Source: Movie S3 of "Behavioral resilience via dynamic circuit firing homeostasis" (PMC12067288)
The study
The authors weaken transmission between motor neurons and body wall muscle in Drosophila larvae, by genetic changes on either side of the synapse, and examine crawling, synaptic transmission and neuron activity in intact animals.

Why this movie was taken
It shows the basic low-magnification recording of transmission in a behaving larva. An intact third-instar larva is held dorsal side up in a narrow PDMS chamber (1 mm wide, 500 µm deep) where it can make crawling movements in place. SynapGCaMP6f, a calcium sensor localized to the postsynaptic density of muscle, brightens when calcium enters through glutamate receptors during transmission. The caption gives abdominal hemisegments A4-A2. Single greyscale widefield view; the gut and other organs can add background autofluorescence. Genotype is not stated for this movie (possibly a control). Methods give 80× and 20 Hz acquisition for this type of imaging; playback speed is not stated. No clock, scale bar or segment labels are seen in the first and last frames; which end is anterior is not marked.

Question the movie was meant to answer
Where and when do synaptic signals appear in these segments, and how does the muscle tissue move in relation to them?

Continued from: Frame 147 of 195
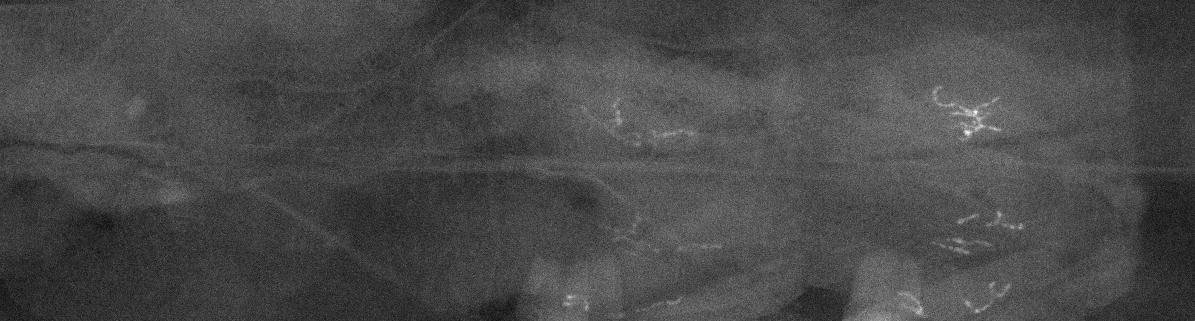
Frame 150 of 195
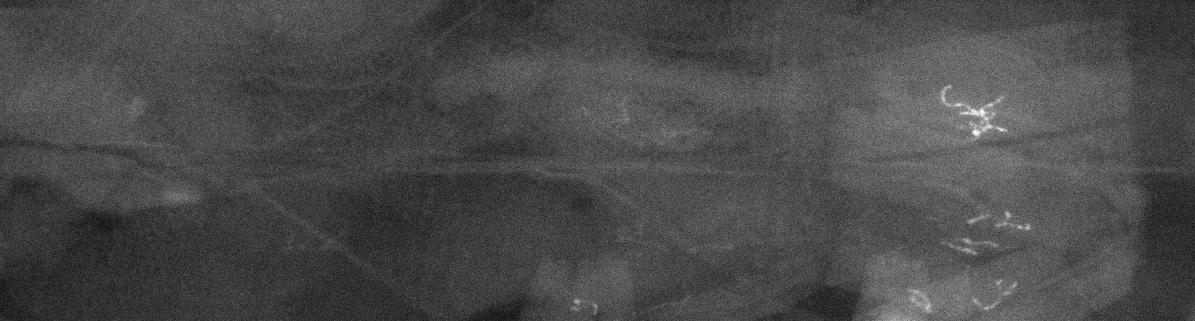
The third segment's muscles now appear to be shortening, while transmission in the second segment nearly stops. All third-segment terminals advance in the direction of the wave by almost the same amount, whereas the inner border of the glow stays still, so the shortening visible in this interval lies mainly between the terminals and that border. The upper cluster's outer end gains only slightly on its inner tip. Together with the fixed border, this makes active contraction more likely than passive carrying, although the interval is short.

SynapGCaMP6f brightens further in the upper cluster and in the rows opposite, so release continues and still builds as the muscle shortens. The diffuse glow also strengthens into a block with outer and inner borders, as it did in both earlier segments.

In the second segment, both main chains fade to faint traces within three frames. Their motor neurons have probably largely stopped firing, leaving the sensor signal to decay. One lateral cluster remains lit, as in the first segment, suggesting that staggered shutdown among muscles is a repeated feature of the motor pattern.

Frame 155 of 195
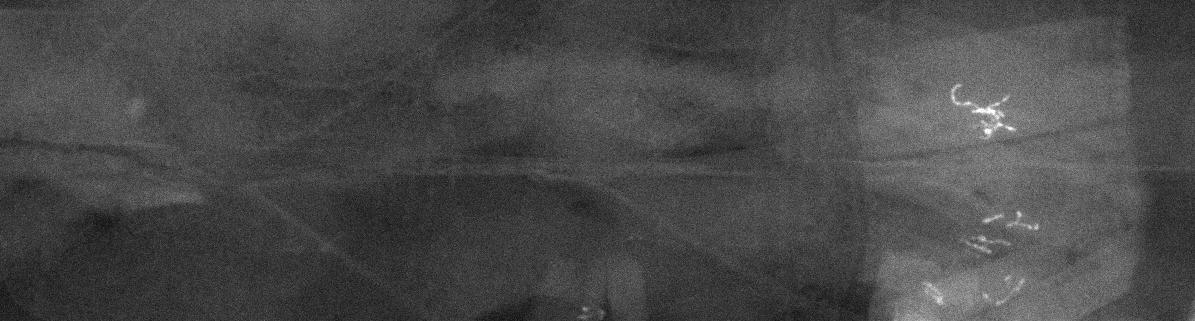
The third segment's muscles are now shortening clearly while their motor neurons keep releasing glutamate. Displacement is graded along the segment: where it can be followed, the outer border of the muscle glow advances most, the outer chain ends and lateral cluster less, the inner chain tips least among the terminals, and the inner border hardly moves. A muscle that was merely carried would move as a unit. SynapGCaMP6f stays bright in the upper cluster and still rises slightly in the rows opposite, so strong drive continues during contraction. The inner border probably marks an attachment site held by the next segment. The visible sliver of that segment brightens diffusely but shows no chains; its muscles may be joining in, although light scattered from the bright neighbour also contributes.

In the second segment, the main chains sink to background, so detectable transmission there has ended. Its lateral cluster is still lit but dims as it moves toward the third segment and the field edge, so the dimming may not be purely neural. That movement fits relaxing muscle being pulled by its contracting neighbour.

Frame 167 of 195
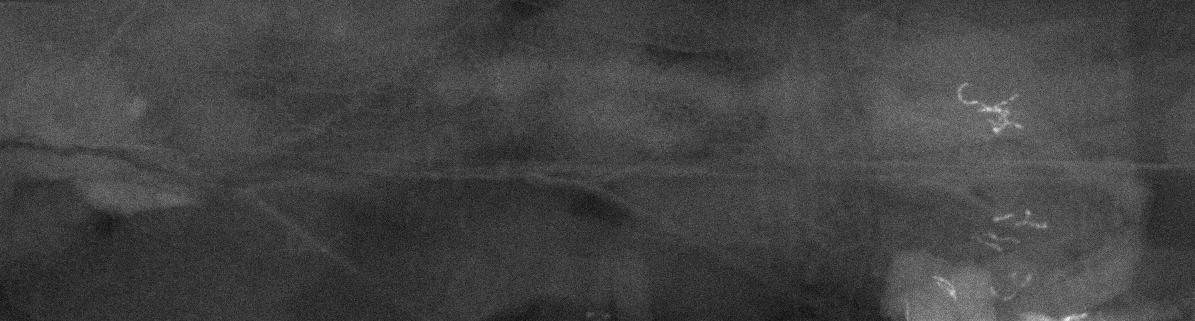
The third segment is moving from active shortening into a held state as drive to its main muscles declines. SynapGCaMP6f dims across all arms of the upper cluster and in the rows opposite, mostly after about frame 164, while the branches stay sharp, so falling motor neuron output is more likely than changing focus. The outer and inner chain ends now advance by similar small amounts, so compression has nearly stopped. Nearly half of the diffuse glow is gone by frame 167 and its borders soften, without the terminals spreading back out, as in the second segment's plateau.

Shutdown is not uniform. One lateral block of muscle, lit since the segment's recruitment began, stays bright with sharp borders, and new bright lateral terminals appear at the field edge from about frame 161 and strengthen by 167. The new ones could be late-recruited inputs; in other larvae, transverse muscles are mostly activated after longitudinal ones (PMC6994239, PMC4980426). However, lateral tissue also shifts slightly toward the axial line, which could carry active synapses into view.

The second segment's lateral cluster is almost gone. No chains are evident in the next segment's visible sliver, whose diffuse glow is dimming less than the third segment's.

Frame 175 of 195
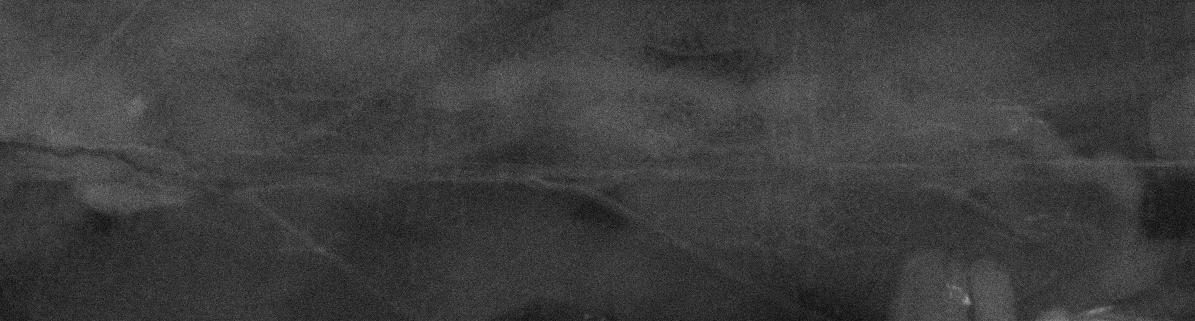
Motor neurons to the third segment's main muscles have all but stopped driving them, and the relaxing segment is starting to be stretched. SynapGCaMP6f falls steeply in the upper cluster and the rows opposite by about frame 170, then trails to near background by 175, probably residual sensor decay after firing stops. The diffuse glow also drains away, exposing a tracheal branch.

Meanwhile the terminals slide onward in the wave direction, and while they are still traceable their inner ends travel farther than their outer ends on both sides of the axial line. This is the reverse of the earlier compression, so the next segment is probably shortening and pulling, although its synapses lie mostly outside the field.

The lateral muscle block outlasts the main muscles, keeping a lit but dimming terminal. As the surrounding glow falls, it again resolves into two parallel fibres oriented across the body, which suggests transverse muscles. These fibres were lit early, so what sets them apart is late switch-off rather than late onset; axial stretching probably widens the gap between them. The lateral terminals at the field edge dim too.

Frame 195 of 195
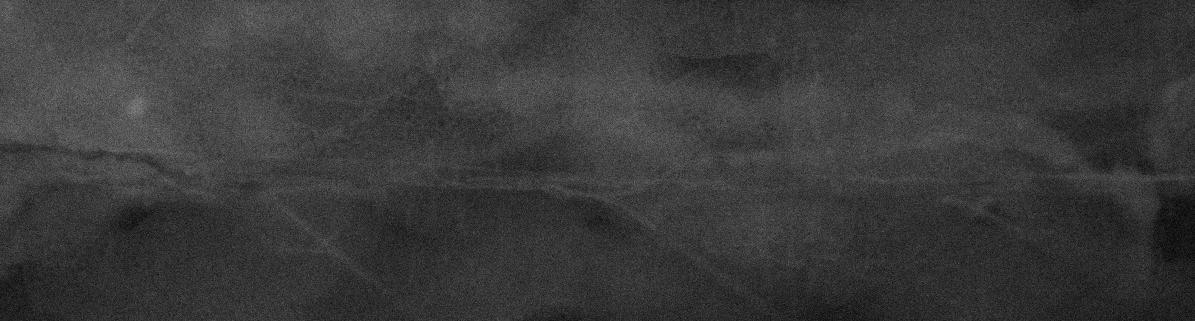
The motor wave has left these segments, and the larva's imaged muscles return to synaptic quiet. The last input to switch off is the one on the third segment's transverse-looking fibres. Its SynapGCaMP6f signal fades by about frame 185, and the glow of the two fibres sinks with it, disappearing by about frame 188. They dim almost in place, so falling transmission and muscle calcium explain this better than movement out of view. The terminals at the lateral edge go dark too, and no segment relights, so no second wave enters.

The tracheal trunk and its branches glide in the wave direction, slowly at first and then faster over the last ten frames, by a similar amount in all three segments. Shared movement suggests internal organs being carried by segments out of view rather than local stretching. The soft patch present since the start has moved with the body wall and dimmed and recovered without following synaptic drive, which supports autofluorescence.

Across the recording, transmission built before clear shortening in all three segments, and main-muscle drive ended before the neighbour finished. If the caption's A4-A2 follows the wave's order, this was a forward wave, although orientation is unmarked.

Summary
Glutamate from motor neurons depolarizes body wall muscle, which then shortens; SynapGCaMP6f reports the accompanying postsynaptic calcium. A single wave crossed three segments. It was probably already in the preceding segment, whose visible strip glowed from about frame 4 and faded from about 57. The first full segment lit at frame 37, shortened by 80, and fell nearly silent by 119. The second showed faint beads by 73, sustained drive from about 99 and shortening from about 112, and its main terminals were dark by 155. The third began at lateral beads near 116 and at its main muscles by 120-122, shortened from about 147 and faded by 175; its last lateral input stopped near 185. Shortening compressed terminals unevenly. Segments ahead were drawn slightly back before contracting, and relaxing segments were probably stretched by the next. By 195 all synapses were quiet.

At 20 Hz, if each movie frame is one acquired frame, local activity lasted about 7.5 s. The axial line is probably a tracheal trunk. The caption's hemisegments, and a sister recording with one trunk on each side of the body and chains flanking each trunk, indicate that the flanking chains are different muscles of one hemisegment, not left and right homologues.

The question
The movie answers this partly, but well for sequence. Synaptic signals appear as branched bouton chains at corresponding positions in successive segments, with long overlap (frames 37-42, 73-99, 116-124). Tissue movement follows: each segment's drive builds while its terminals hardly advance, then its outer border advances toward a nearly fixed inner border (about 73-92, 112-124 and 147-161). Transmission continues into shortening and declines around the plateau (101-112, 136-147, 167). Visceral tissue moves before local synapses light up (frames 1-42), while the preceding segment brightens. A forward A4-to-A2 wave is inferred: anterior is unmarked, but tracheal branches run laterally in the wave direction here and toward the head in the sister recording of a forward wave. Muscle identities, firing rates and exact delays remain unresolved, and one wave cannot show variability.

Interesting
1. Lateral inputs, including those on transverse-looking fibres, outlast the main muscles in every segment (frames 109-143, 147-170, 170-185), but do not consistently start after them: they lag in the first segment and lead slightly in the third. In other work, transverse muscles are mostly activated late (PMC6994239, PMC4980426), so a different muscle group or separate control of switch-off are both possible. Confidence is good for the late switch-off, moderate for onset because tissue moves into view. Test: image laterally with muscles identified, and silence candidate premotor neurons.

2. Some inputs fire briefly before sustained drive. Extra boutons on both first-segment muscles flash together at 50-51, fade by about 58, and similar sites return from about 72. A second-segment terminal flashes at 92, fades by 98 and relights; a third-segment one flickers at 122-133. One motor neuron shared by two muscles, such as a phasic Is neuron (PMC7424871), could explain the first flash. I am fairly sure of the flashes, unsure of the neurons. Test: label Ib and Is terminals separately and repeat over many waves.

3. A diffuse glow with segment borders rises around shortening and falls while synapses stay lit (93-104, 132-137, 158-167). It could be muscle calcium, thickening or out-of-focus sensor, and muscles may hold their length after it falls. The partial dissociation is fairly secure, its source is not. Test: add a calcium-insensitive muscle marker and a cytosolic red calcium sensor.

